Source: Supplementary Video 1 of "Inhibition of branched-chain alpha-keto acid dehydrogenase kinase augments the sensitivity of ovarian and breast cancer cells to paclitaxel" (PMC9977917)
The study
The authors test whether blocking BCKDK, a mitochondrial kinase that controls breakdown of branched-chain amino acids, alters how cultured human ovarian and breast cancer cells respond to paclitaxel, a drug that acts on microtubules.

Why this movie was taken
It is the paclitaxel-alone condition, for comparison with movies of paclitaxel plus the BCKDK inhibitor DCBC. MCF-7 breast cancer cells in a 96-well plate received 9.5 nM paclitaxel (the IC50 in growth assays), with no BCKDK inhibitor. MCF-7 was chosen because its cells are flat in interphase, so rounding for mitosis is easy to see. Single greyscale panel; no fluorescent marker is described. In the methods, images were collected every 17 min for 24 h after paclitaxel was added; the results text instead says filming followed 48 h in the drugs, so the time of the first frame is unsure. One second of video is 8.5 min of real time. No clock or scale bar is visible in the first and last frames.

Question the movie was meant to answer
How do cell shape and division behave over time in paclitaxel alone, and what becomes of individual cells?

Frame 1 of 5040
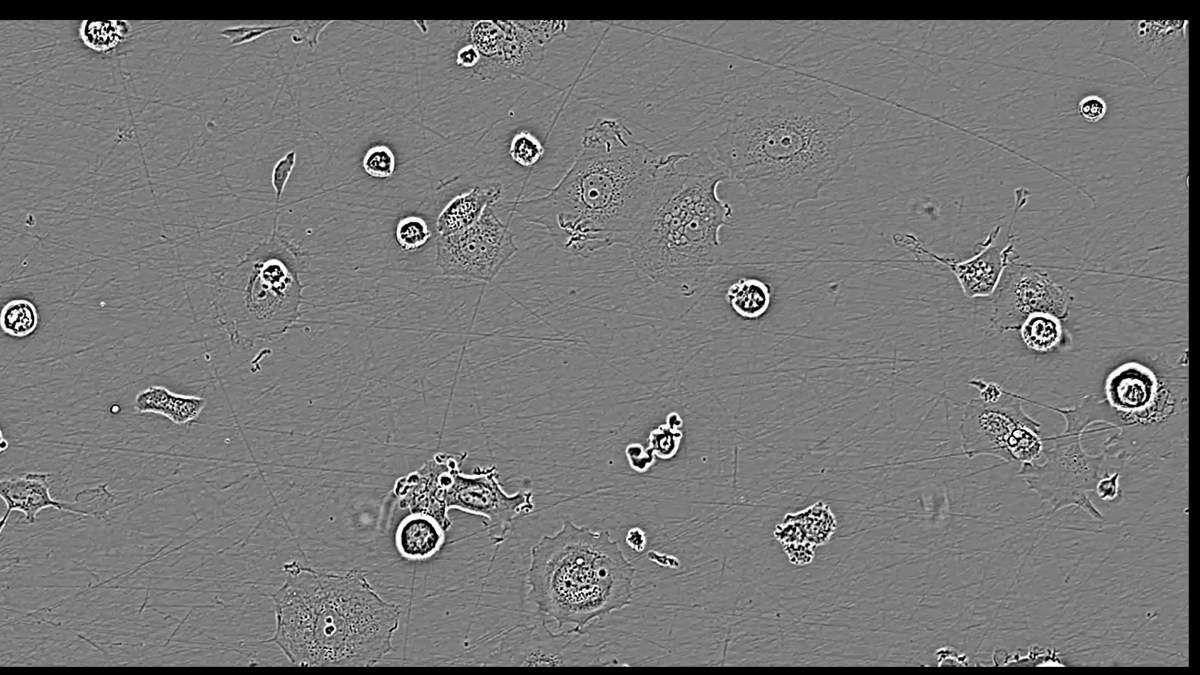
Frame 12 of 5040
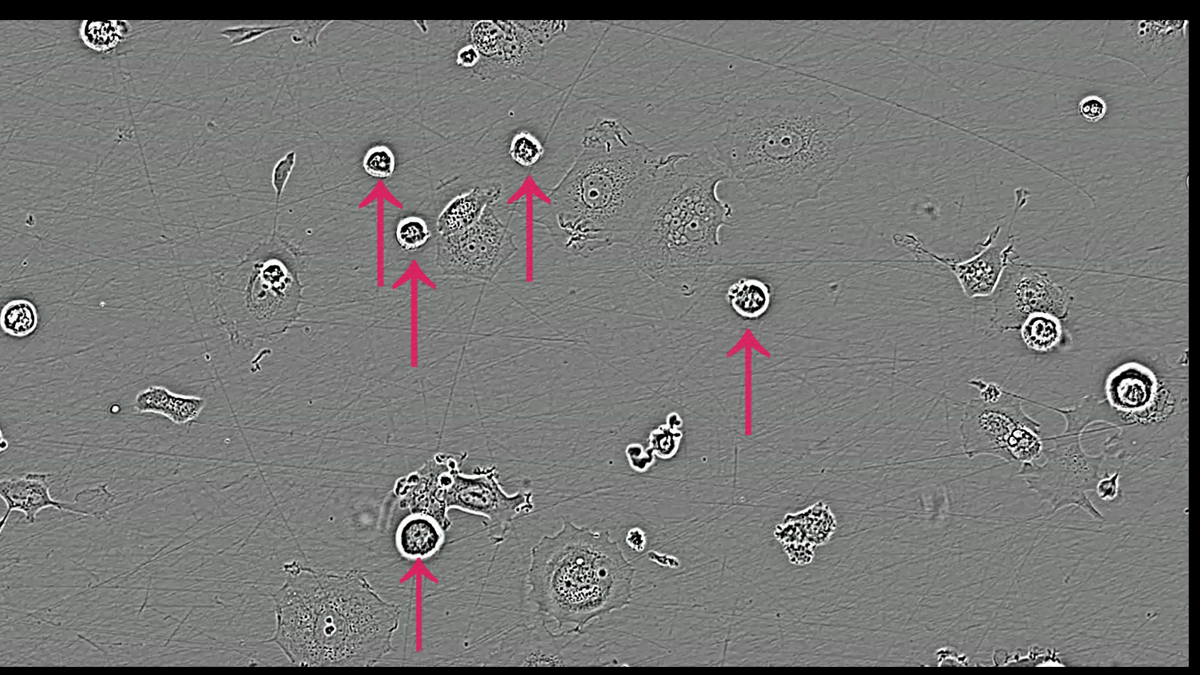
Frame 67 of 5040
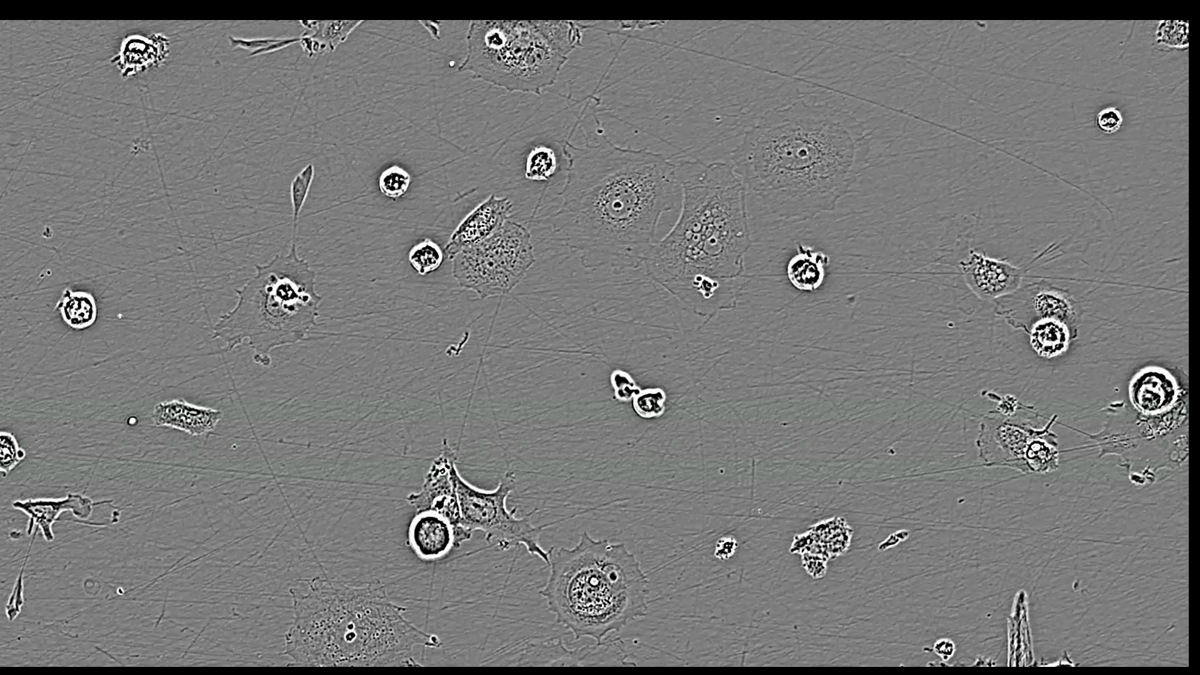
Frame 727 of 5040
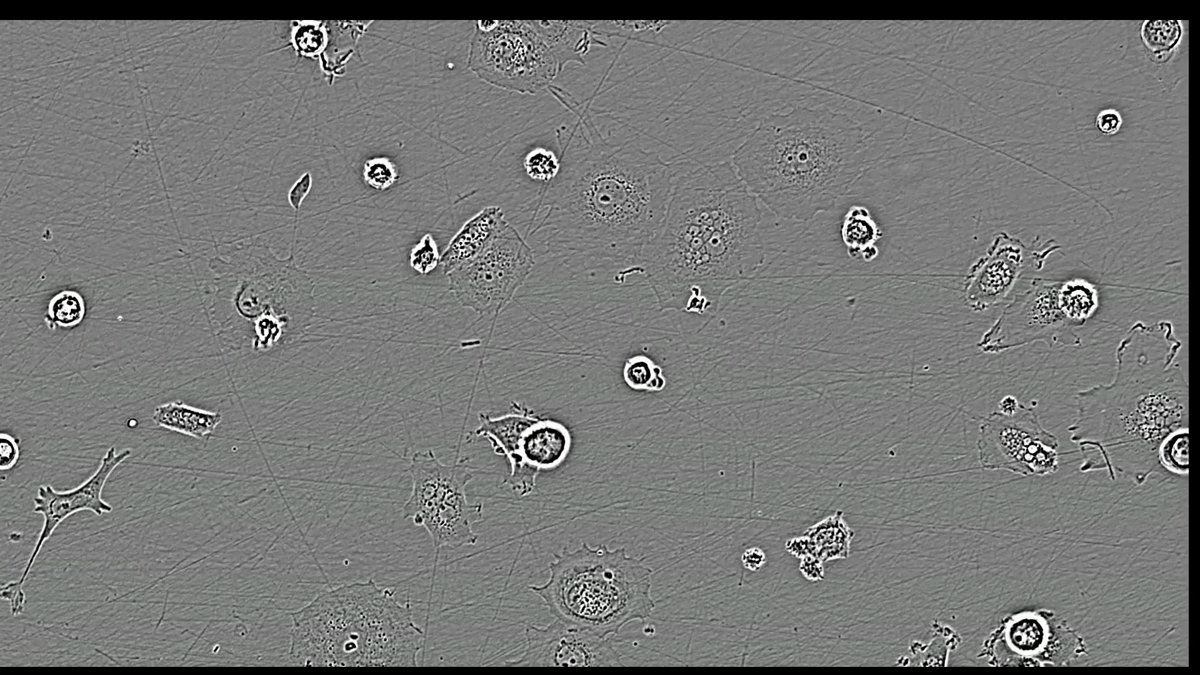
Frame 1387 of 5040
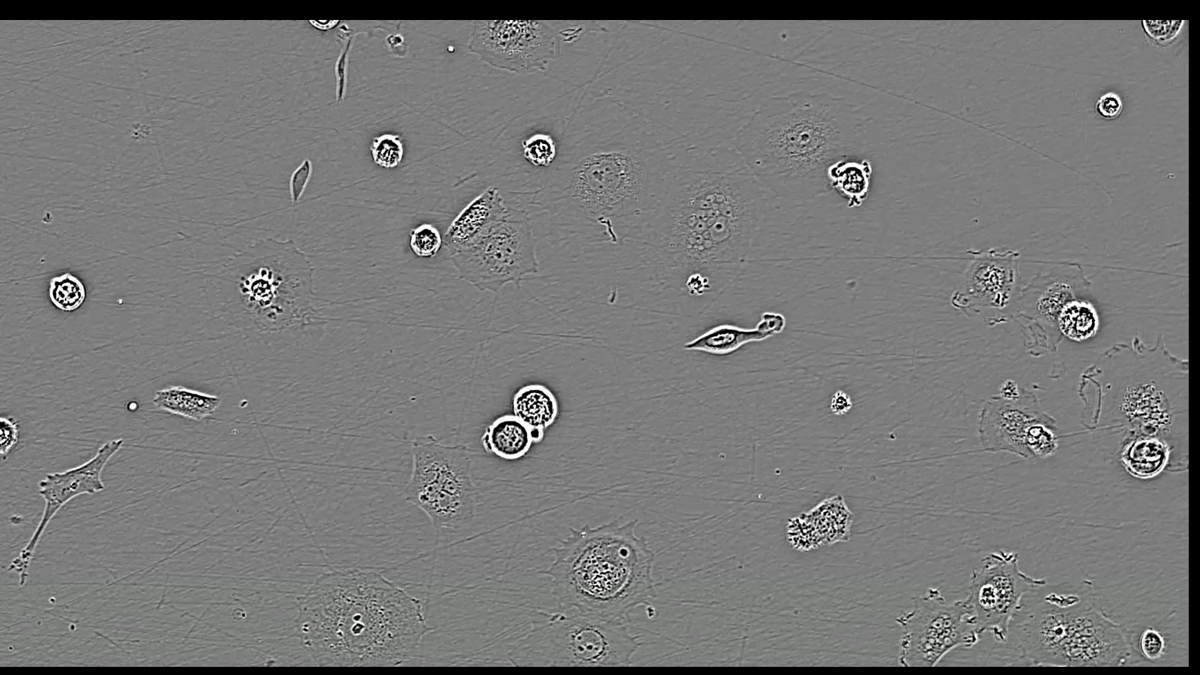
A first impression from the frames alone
A leaf-shaped body on a thin thread stays still for about 16 h, then disappears as the spread cell rounds up and arrives at its position. Seen: a small leaf-shaped body tapers into a thin, straight thread that runs toward the left spread cell (clear in close-ups at frames 429, 727, 1285, 2283 and 2854). The body barely moves while that cell crawls and repolarises. At 3425 the cell has contracted and a leaf-like arm joins it at about the same spot. By 3568 the leaf is gone and the rounded cell lies about where it was. Inference: the leaf may be an adhesive cytoplasmic outpost, or an incompletely severed fragment, still tethered to the cell; at rounding the tether could guide or pull the cell body to it and the fragment be reabsorbed. Established: rounding mitotic cells keep retraction fibres that can pull them back along former adhesions, but a large swelling held for this long is unusual. The notes do not mention it. A bystander fragment covered by the moving cell would look similar.

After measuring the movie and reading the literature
One cell apparently reclaims its tethered outpost
In one breast cancer cell treated with paclitaxel, a small leaf-shaped piece stuck to the plastic stayed linked to the cell by a hair-thin thread, on and off visible for about 16 hours, and could no longer be found after the cell contracted and rounded up beside it; whether it truly merged with the cell was not tested.

A spread MCF-7 cell in paclitaxel has a small leaf-shaped body lying above it on the plastic. The first reader suspected that the two were joined and that the cell later took the leaf back. In this one cell the joining is well supported, the taking back is likely but unseen, and guidance by the tether is not supported. The deciding tests, labels for membrane and cytosol and cutting the thread, cannot be run on this movie.

The movie contains 85 true exposures, 17 min apart. After registration, static dots move by at most about 0.3 px. For 57 exposures, about 16 h, the leaf kept its size and angle. It was not quite still: it crept 16-18 px toward the cell. A thin thread runs from its lower point to a cusp of the cell edge. The thread is not a scratch: it moves with the leaf and is missing from the background once the leaf has gone. In 33 of 56 exposures it is darker than any line found there later; in 23 it is not, mostly in softer frames.

The end takes three exposures. The cell sends a lamella up and left, past the leaf, then lies contracted to its left. The leaf's far tip has hardly moved, but its near end has swung round and meets the cell by a neck. Next, the leaf is no longer recognisable, a ragged body carried by the cell covers its place, and a knob sticks out beyond the old tip. Then the knob is gone and nothing is left on the plastic. The cell moves on, about 45 px from the old tip, and stays round until it leaves the field.

Pivoting on a fixed tip is what a pulled, anchored piece should do. I put absorption at about 70%; loss between exposures or pickup of a bystander remains possible, and the knob counts against me.

The full sequence appears in 0 of 5 other movies. One MOESM4 cell loses a swelling on a neck at rounding; one MOESM5 leaf on a thread persists and is not absorbed. Two other rounding cells in this movie had no such body. No drug-free movie exists.

Figure 5 and the supplement text score only rounding, division, flattening and lysis; the fate maps were not opened as images. Retraction of long protrusions at rounding (PMC7619237) and fixed-tip retraction fibres are known. What is left is the size and long life of one outpost: a modest new case of a known kind.

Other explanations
1. Severed bystander fragment picked up by the moving cell (~15%): explains disappearance, but not the thread on the cusp, the creep or, unless contact came first between exposures, the e57 pivot. 2. Leaf loosened and floated away (~12%): the e58 knob and the exposure gap allow it; at e57 it was joined to the cell. 3. Scratch (<3%): refuted by the late average and by the line moving with the leaf. 4. Drift or video artefact (<2%): dots move at most ~0.3 px. 5. Small separate cell or cytoplast on a bridge (~5%; overlaps the above): no nucleus resolved, no DNA stain. 6. Rounding is death or detachment rather than mitosis: not excluded; blebs and debris are present, while the later smooth sphere fits mitotic arrest. This does not alter the tether reading.

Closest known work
PMC7619237 (opened, passages), the nearest: elongated endothelial cells that round in vitro retract their protrusions strongly; isomorphic cells keep them. Same: uptake of long protrusions at rounding. Differs: no near-severed swelling on a thread, no paclitaxel. PMC10165398 (opened, passages): rounding HeLa cells leave retraction fibres whose tips stay in place in mitosis. Same: fixed far anchor. Differs: plain fibres formed at rounding. PMC7614879 (opened, passages): retraction fibres hold rounded MCF10A cells, carry force, can be severed. Differs: no swollen body, no uptake. PMC9786993 (not opened, search opening only): migrasomes form on retraction fibres; the leaf (~43 px long, near the width of small rounded cells here) is probably too large. Left as possibly new: only the combination of a large swelling on a thread held ~16 h and then apparently taken back, in one cell.

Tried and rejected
Scratch: rejected by late average and line scores. Drift: rejected by registration and static dots. Continuous thread detection: failed in 23 of 56 exposures, so continuous presence is inferred. Leaf segmentation from e57 merges with the cell and was not used as leaf size. Cell arriving and staying at the leaf's position: not upheld, it moves on by e60. Leaf stays still: only roughly, it creeps 16-18 px. General effect of rounding: 0 of 2 other cells in this movie. A static spindle-shaped fragment in MOESM4, not visibly connected to any cell, stays to the end: a useful contrast.

